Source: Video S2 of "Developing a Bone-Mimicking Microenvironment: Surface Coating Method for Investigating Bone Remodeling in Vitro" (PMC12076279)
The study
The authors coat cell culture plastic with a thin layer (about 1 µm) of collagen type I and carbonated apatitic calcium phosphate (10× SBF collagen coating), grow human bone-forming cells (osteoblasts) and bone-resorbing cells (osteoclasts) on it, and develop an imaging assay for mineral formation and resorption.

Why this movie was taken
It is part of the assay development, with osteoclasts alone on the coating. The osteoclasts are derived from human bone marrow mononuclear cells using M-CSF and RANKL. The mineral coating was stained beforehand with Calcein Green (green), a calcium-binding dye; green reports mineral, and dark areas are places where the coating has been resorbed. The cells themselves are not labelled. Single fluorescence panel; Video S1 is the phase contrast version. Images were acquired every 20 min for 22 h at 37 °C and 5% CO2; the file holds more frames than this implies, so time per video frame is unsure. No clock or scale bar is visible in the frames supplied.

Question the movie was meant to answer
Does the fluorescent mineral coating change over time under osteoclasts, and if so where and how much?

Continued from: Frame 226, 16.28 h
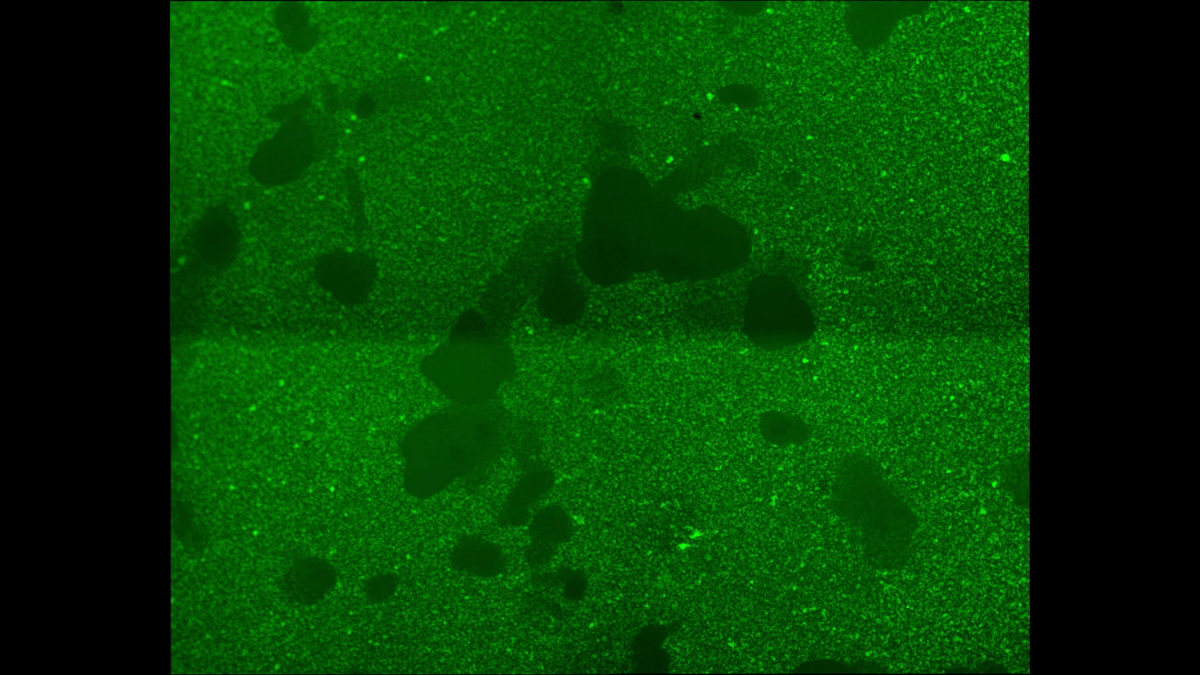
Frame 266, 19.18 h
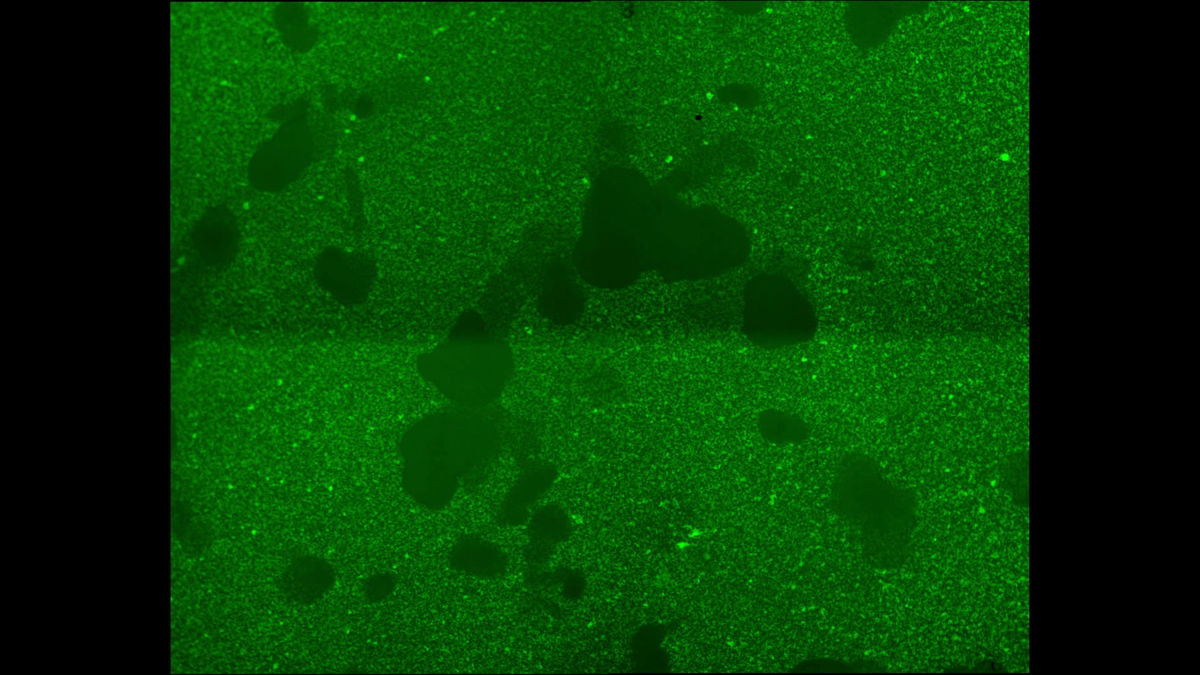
Osteoclast activity shifts to the large oval pit, which now advances most. Its lower lobe pushes quickly into intact coating, about three times as far as in the previous interval, and accounts for most of that pit's growth so far. This pit was almost still for the first ten hours, so a resting site can become active again. The shallow inner area beside it keeps some grain, while the bridge to the pit above loses its grain and is left as a faint, smooth film, so the two pits have nearly merged.

The lobe at the left lower corner of the merged central pit advances only slightly, and the mineral notch on that pit's upper side dissolves. A rounded darker zone becomes clearer inside the lobe; it is probably a cell dimming the background, as little mineral is left there.

The upper left pit extends further downward; phase contrast shows an osteoclast-like cell body at this advancing end. The seam-straddling pit also widens on its outer side. Near the lower right, a new lobe loses grain on the upper outer side, mostly after about 18 h, so a cell there is still resorbing fresh coating. Many other pits hold their margins.

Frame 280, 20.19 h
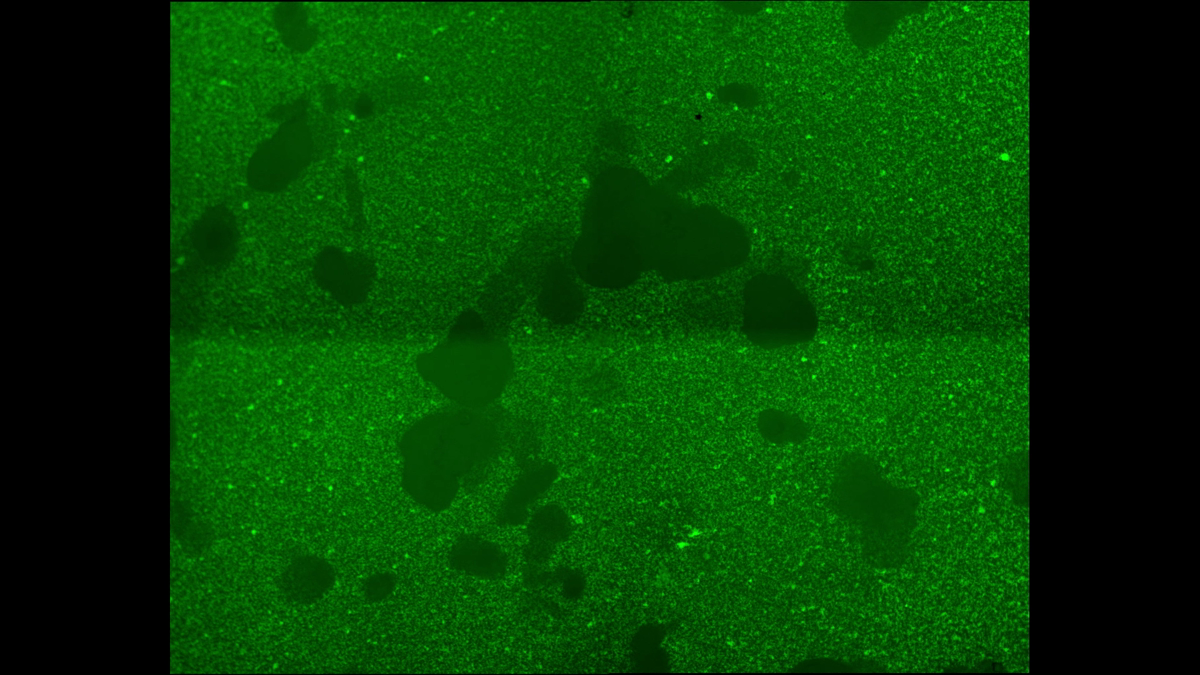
Osteoclasts make only small gains in this hour, and only at margins that were already active. The lower lobe of the large oval pit creeps slightly further into intact coating, while the bright mineral grains nearby stay in place, so a seal is probably still being shifted forward there. The lobe at the left lower corner of the merged central pit may also edge outward, but by little more than the edge uncertainty.

In the thinned area near the lower right, the lobe facing the edge of the field becomes a little darker and better outlined, yet grain remains. An osteoclast is probably still thinning mineral there, although shading by the cell could add to the effect.

The faint boundary between the large oval pit and the one above it persists, so their merger is still incomplete. No new pit opens and no cleared area regains signal, consistent with lasting, local mineral loss.

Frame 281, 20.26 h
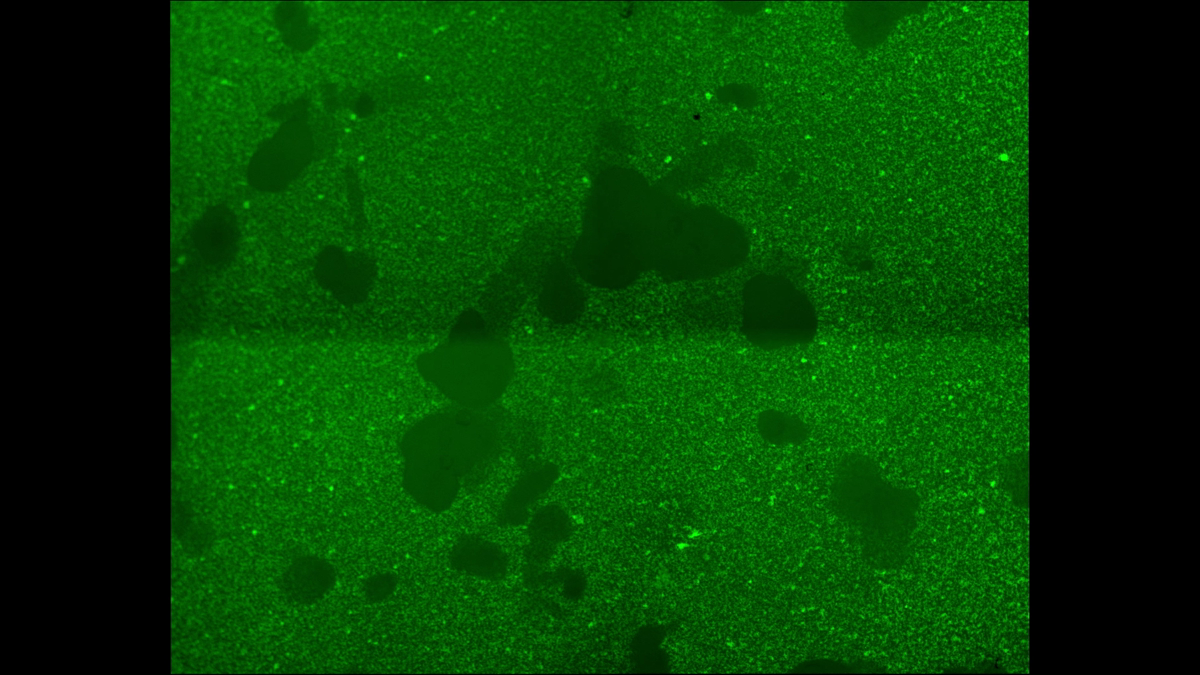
The osteoclasts clear no new mineral that can be resolved over this single acquisition step, which is probably about 20 minutes rather than the few minutes the label suggests, because the file repeats each acquired image. That is expected when even the active margins have taken hours to advance visibly. The lower lobe of the large oval pit keeps its outline, the faint, grain-free film between it and the pit above survives, and the newest lobe near the lower right keeps part of its grain. Pits and bright mineral grains shift slightly together, and the grain softens toward the left edge, so these are registration and focus effects, not resorption.

Faint small marks on the cleared floor of the large oval pit change between the two frames. With the mineral there already gone, they probably come from a cell above the floor. Phase contrast shows a crumpled, probably retracting cell in this pit, which also fits a lobe that has stopped advancing. No grain returns to the cleared areas, so the mineral loss still looks lasting.

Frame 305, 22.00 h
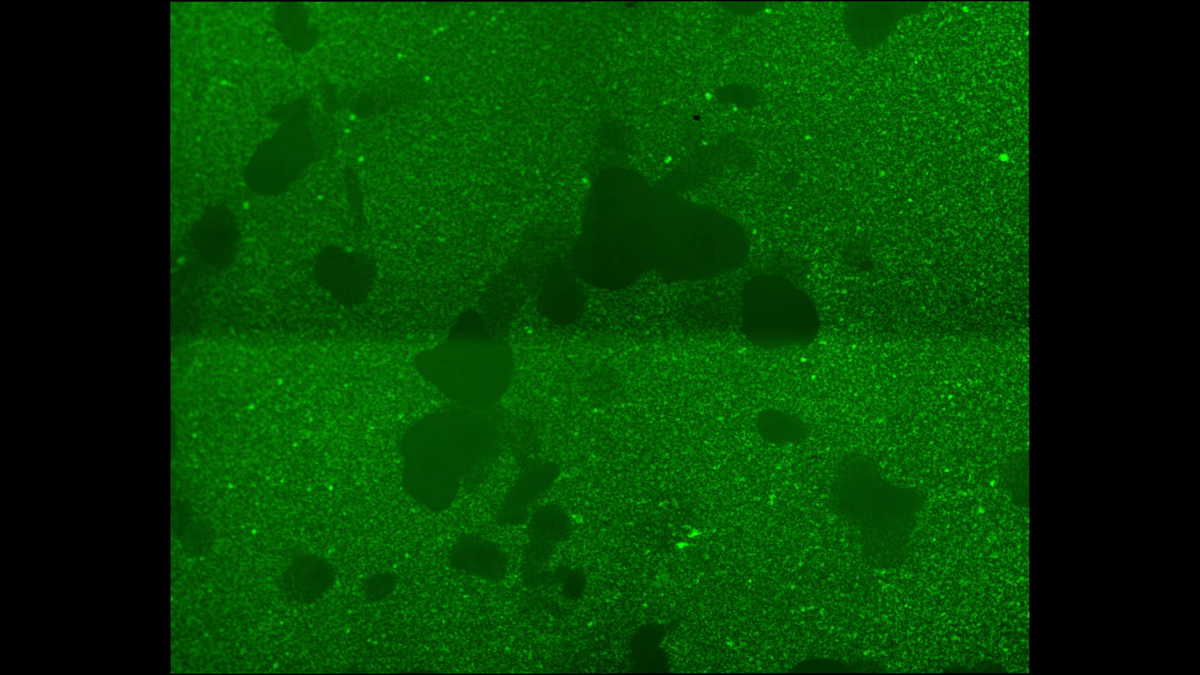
Osteoclasts make small further gains at sites that were already open, and no new pit appears by the end of the movie. The outer side of the pit above the large oval one becomes slightly more pointed, and the upper left pit and the seam-straddling pit edge outward while nearby mineral grains hold position. The newest lobe near the lower right loses a little more grain. The last grain in the notch on the upper side of the merged central pit clears. The large oval pit's lower lobe and the central pit's left lower corner hardly move, so those sites have probably paused. Only a faint, smooth film separates the large oval pit from the one above.

A small dark spot near the upper left pit lightens as a rounded body seen there in phase contrast leaves. It reaches about the brightness of a cleared floor, not that of intact coating, so a small pit probably lies beneath it.

Across the movie, mineral loss is local and intermittent, enlarging old pits and clearing one fresh area. Cleared floors regain no grain, but all brighten evenly, probably from background such as released dye, so this is not mineral returning.

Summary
Osteoclasts seal off patches of mineral with an actin ring and, as known from other work, secrete acid beneath a ruffled border to dissolve apatite, while cathepsin K digests collagen. Here the cells are unlabelled, so only lost calcein grain reports their work. Pits and shallow tracks already existed at 0 h, and slow gains at a few of them continued from the start. Advance was plain by 5.28 h: the pit above the large oval one, the small pit beside the long track and pits at the upper edge grew mostly in the first 10–12 h, and the two central pits merged broadly by 8.03 h. From about 2 to 10 h a narrow strip lengthened steadily away from a small pit at upper left. From about 7 h, fresh coating near the lower right lost its grain, and its core was fully cleared by about 16 h. The central pit added a lobe, fastest at 14–16 h. The large oval pit, nearly still until then, advanced mainly at 16–19.4 h and all but merged with the pit above. Resorption was local and intermittent, and mainly enlarged existing pits.

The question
Yes, the coating changes under osteoclasts. Judged by loss of grain relative to untouched coating, the cleared share of the field rose from about 5.6% at 0 h to 8.5% at 22 h, while bright grains and many pit margins held position. The central pits together gained about 60%, the pit above the large oval one roughly doubled, the upper left pit gained about 80% and the large oval pit about 30%, mostly at one side of each. These are areas only: there is no scale bar, and 61 acquired images at 20-minute spacing would span about 20 h, so times may be about 10% too long. Depth cannot be read from brightness, because cleared floors brightened evenly by a fifth to a half or so while the coating dimmed slightly and lost contrast, as released dye plus bleaching could produce. Phase contrast of the same field shows cell bodies at some growing margins, which supports osteoclasts as the cause, but there is no cell-free control.

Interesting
First, activity moves between sites: the large oval pit waited about 10 h before growing, while early growers stopped. This could mean a resident osteoclast restarts, or another cell arrives. One-sided extension of a pit without loss of the actin ring has been filmed on bone (PMC5482982). The timing is well supported, its cause only probable; live actin and a pH probe imaged with calcein would test it.

Second, the newer area near the lower right faded evenly over about eight hours instead of spreading from a sharp edge, and ended as smooth as a cleared pit. The older patch beside it kept its grain throughout. This could reflect dissolution straight down under a spread cell, with the older site abandoned early. The full clearance is well supported; height mapping of the same site after cell removal, plus V-ATPase inhibition, would test the mechanism.

Third, the narrow strip grew at a nearly constant pace and then stopped, lasting to 22 h. Steady lengthening argues against a scratch and fits a shallow trench, since trench-making osteoclasts on bone also move at constant speed (PMC5482982). No cell was identified at its tip, so confidence is moderate; live actin imaging, or electron microscopy of the stripped coating, would help.

